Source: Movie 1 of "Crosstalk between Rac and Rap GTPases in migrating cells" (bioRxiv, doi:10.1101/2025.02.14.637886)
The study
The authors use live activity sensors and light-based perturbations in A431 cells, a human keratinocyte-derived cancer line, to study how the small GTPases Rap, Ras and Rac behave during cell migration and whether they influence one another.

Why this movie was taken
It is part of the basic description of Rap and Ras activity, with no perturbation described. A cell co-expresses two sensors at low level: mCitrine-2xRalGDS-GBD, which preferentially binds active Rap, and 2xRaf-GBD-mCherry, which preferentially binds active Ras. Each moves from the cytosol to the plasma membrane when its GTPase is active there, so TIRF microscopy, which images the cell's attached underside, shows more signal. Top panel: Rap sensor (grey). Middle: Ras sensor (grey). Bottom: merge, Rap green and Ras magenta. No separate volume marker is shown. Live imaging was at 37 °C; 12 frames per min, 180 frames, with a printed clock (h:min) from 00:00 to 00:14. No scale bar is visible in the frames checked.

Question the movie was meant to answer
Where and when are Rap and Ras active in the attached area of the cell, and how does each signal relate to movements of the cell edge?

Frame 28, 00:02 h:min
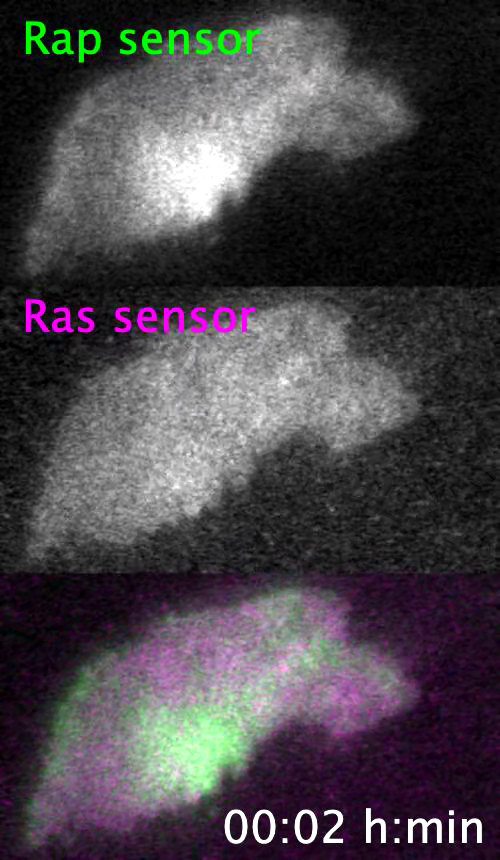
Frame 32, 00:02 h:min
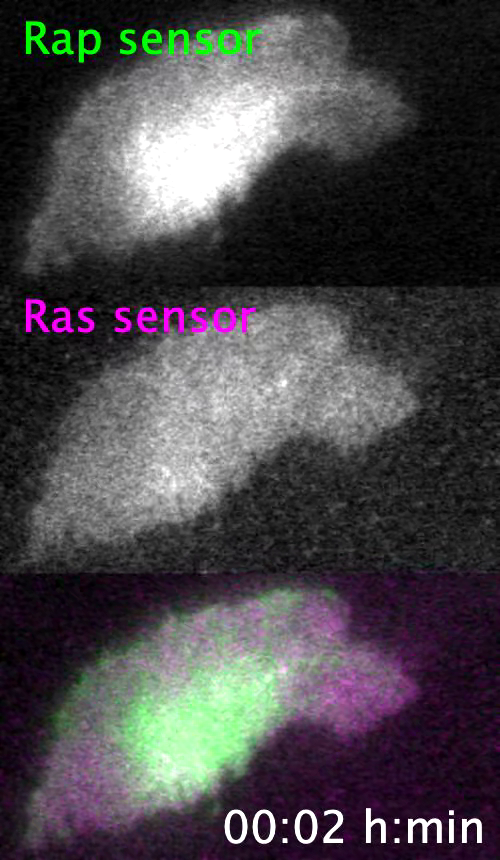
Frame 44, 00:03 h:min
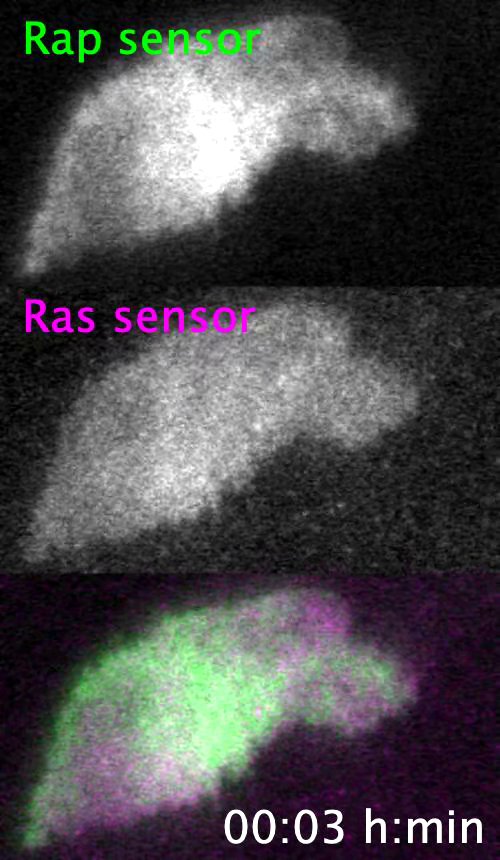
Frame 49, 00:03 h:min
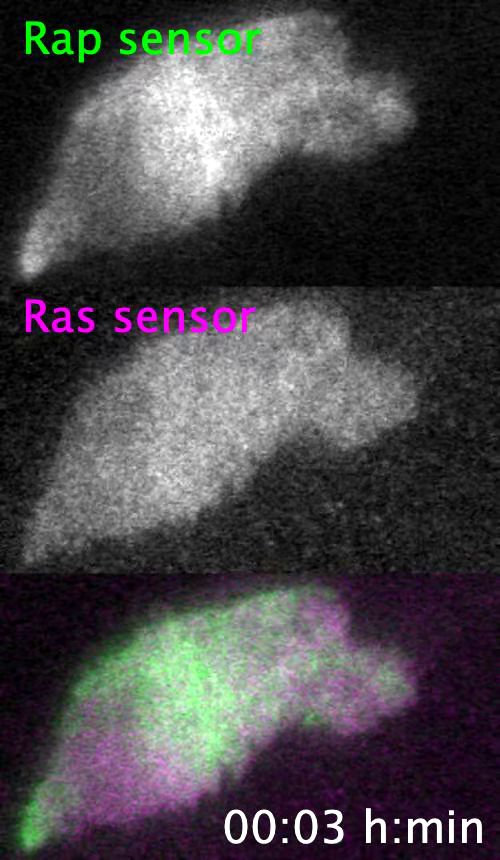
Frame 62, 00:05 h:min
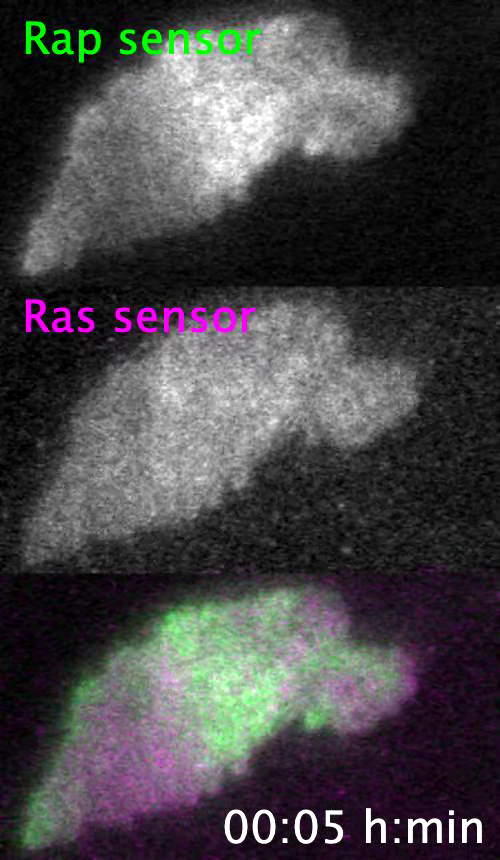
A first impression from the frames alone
Active Rap flares and collapses repeatedly in the cell interior, as an excitable or oscillatory circuit might. Seen: the Rap sensor condenses from a diffuse patch into a focus (about frames 21-28), expands into a saturated domain (31-41) and collapses. It then reloads in the same half of the cell around 00:05-00:06, 00:08, 00:10 and 00:13, with uneven spacing near two and a half minutes. The Ras sensor on the same membrane stays nearly even, so changes in contact or thickness are unlikely as the main cause. Known: Ras/Rap networks in Dictyostelium have been proposed to be excitable. Inference: positive feedback on Rap exchange factors plus delayed GAP recruitment could give all-or-none flares with a refractory pause. Five irregular events cannot establish a period, and repeated external triggers would look similar.

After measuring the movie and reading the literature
Rap flares repeatedly beneath a cancer cell
Under one cancer-derived cell the adhesion switch Rap turned on in broad patches and faded again about four times in 15 minutes, which the authors already report and plot; whether a self-triggering circuit causes this was not tested.

What cannot be tested comes first. Calling these flares excitable needs a threshold, a uniform response and a refractory pause, and none can be tested in this movie. The mechanism therefore stays open.

Rap is a switch that helps cells grip their substrate. What is seen, in one cell, is four flares of the Rap sensor beneath the body: peaks at about 170, 385, 495-550 and 810 s. Local Rap variation is about three times that of Ras. Frame repeats and bleaching do not explain them.

Several details of the first reading fail. The event listed at 00:10 is not in the body, which is then at its lowest; activity is at the lower-left tip. The saturated domain is partly display clipping, up to about 21% of core pixels. The authors' unclipped peaks are graded, which speaks against an all-or-none response. Spacing is irregular.

Spreading from a focus is firm in one of four flares, the first. A null that keeps spatial smoothness leaves the second and third uncertain and the fourth without a trend, and even the first fails a plane-fit test at longer correlation lengths. My earlier permutation test was too lenient.

Ras is not flat: it rises 5-9% where Rap rises most. In the body it trails flares 1 and 2 by about 25 and 35 s, but flare 3 by only 5 s, and in flare 4 it leads. Outside the body there is no delay. Contact change, weak sensor cross-binding and real Ras activation remain possible.

Other movies do not confirm generality. One large Rap-sensor interior, in a cell with light-controlled Rac, has no flares; two small cells pulse but are edge-dominated; one cannot be tested. The control sensor is quiet. I put a feedback circuit at about 45% and repeated local triggers at about 38%.

The paper reports the core finding: 'transient pulses in central cell attachment areas', arrowed in a kymograph and plotted for this same cell. I viewed Figures 1-4 and found no supplementary figures. The nearest other paper shows the Rap1 reporter in excitable waves ahead of the Ras reporter in Dictyostelium, with a Rap GEF and RapGAP1 as candidate feedbacks.

What is left as new is small: one spreading flare and two delayed Ras bumps in one cell. That is a lead, not a result. The finding is already in the source paper and of low interest.

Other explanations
1. Repeated local triggers (growth-factor receptor signalling in 10% serum, adhesion or tension changes) on a non-excitable Rap switch: about 38%. FOR: irregular timing, graded peaks, 3 of 4 flares without firm spreading; the authors place a growth-factor-type signal upstream of Rap (Fig. 4d). AGAINST: flare 1 spreads from a focus. No test here separates this from excitability.
2. Membrane-to-glass distance, ruffles or thickness as the main cause: about 10%. FOR: co-located 5-9% Ras rise; no volume marker in this movie. AGAINST: Rap rises 1.5- to 2-fold in the same tiles; the soluble control sensor in Movie 3 gives 0.01 peaks/tile/10 min (one other cell).
3. Edge or protrusion Rap spreading inward: about 7%. FOR: flares 1 and 2 begin near margins. AGAINST: the notched margin hardly moves in flare 1.
Ras bump: real Ras activation, weak Raf-GBD binding to Rap, or contact change. Pure bleed-through should have no lag, so it is unlikely for flares 1 and 2. Not separable here.

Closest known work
Source preprint 10.1101/2025.02.14.637886 (opened): same cell, same pulses, plotted; excitability not tested.
Nearest other paper: PMC6413885 (opened, Rap passages; Dictyostelium). RalGDS (active Rap1) is the earliest reporter in excitable cortical waves, leading PHcrac by 4.1 um against 1.7 um for the Ras reporter; a Rap1 GEF (GflB) and RapGAP1 are proposed as positive and negative feedback, close to the first reader's mechanism. Differs: giant amoeba cells. Left as new: only that Rap patches in one human carcinoma cell may spread (1 of 4 flares) and be trailed by Ras (2 of 4).
PMC10724141 (opened in part; same laboratory, Rho-family crosstalk in A431 and other lines): discusses excitable or oscillatory dynamics; no Rap pulses in the passages read.
PMC11988430 (opened in part): states that Ras/PI3K waves and excitable features are known in several cell types including epithelial cells; not about Rap.
PMC6432713, PMC10933043, PMC7710677 (search openings only, not opened).

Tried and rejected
Spliced or repeated frames. A regular period: weak and site-dependent. Amplitude or plateau reading: prevented by clipping. Flat Ras: rejected; whole-movie Rap-Ras correlation 0.45 at +10 s (0.43 at zero) against a circular-shift null 99% of 0.13, so most of the link is near-simultaneous. A general Ras delay: rejected, 2 of 4 flares. A travelling wave in general, and a speed: rejected, firm in 1 of 4 flares and the plane fit fails at longer correlation lengths; my earlier permutation test was too lenient. Clean replication in other movies: not available, and Movie 6 negative.

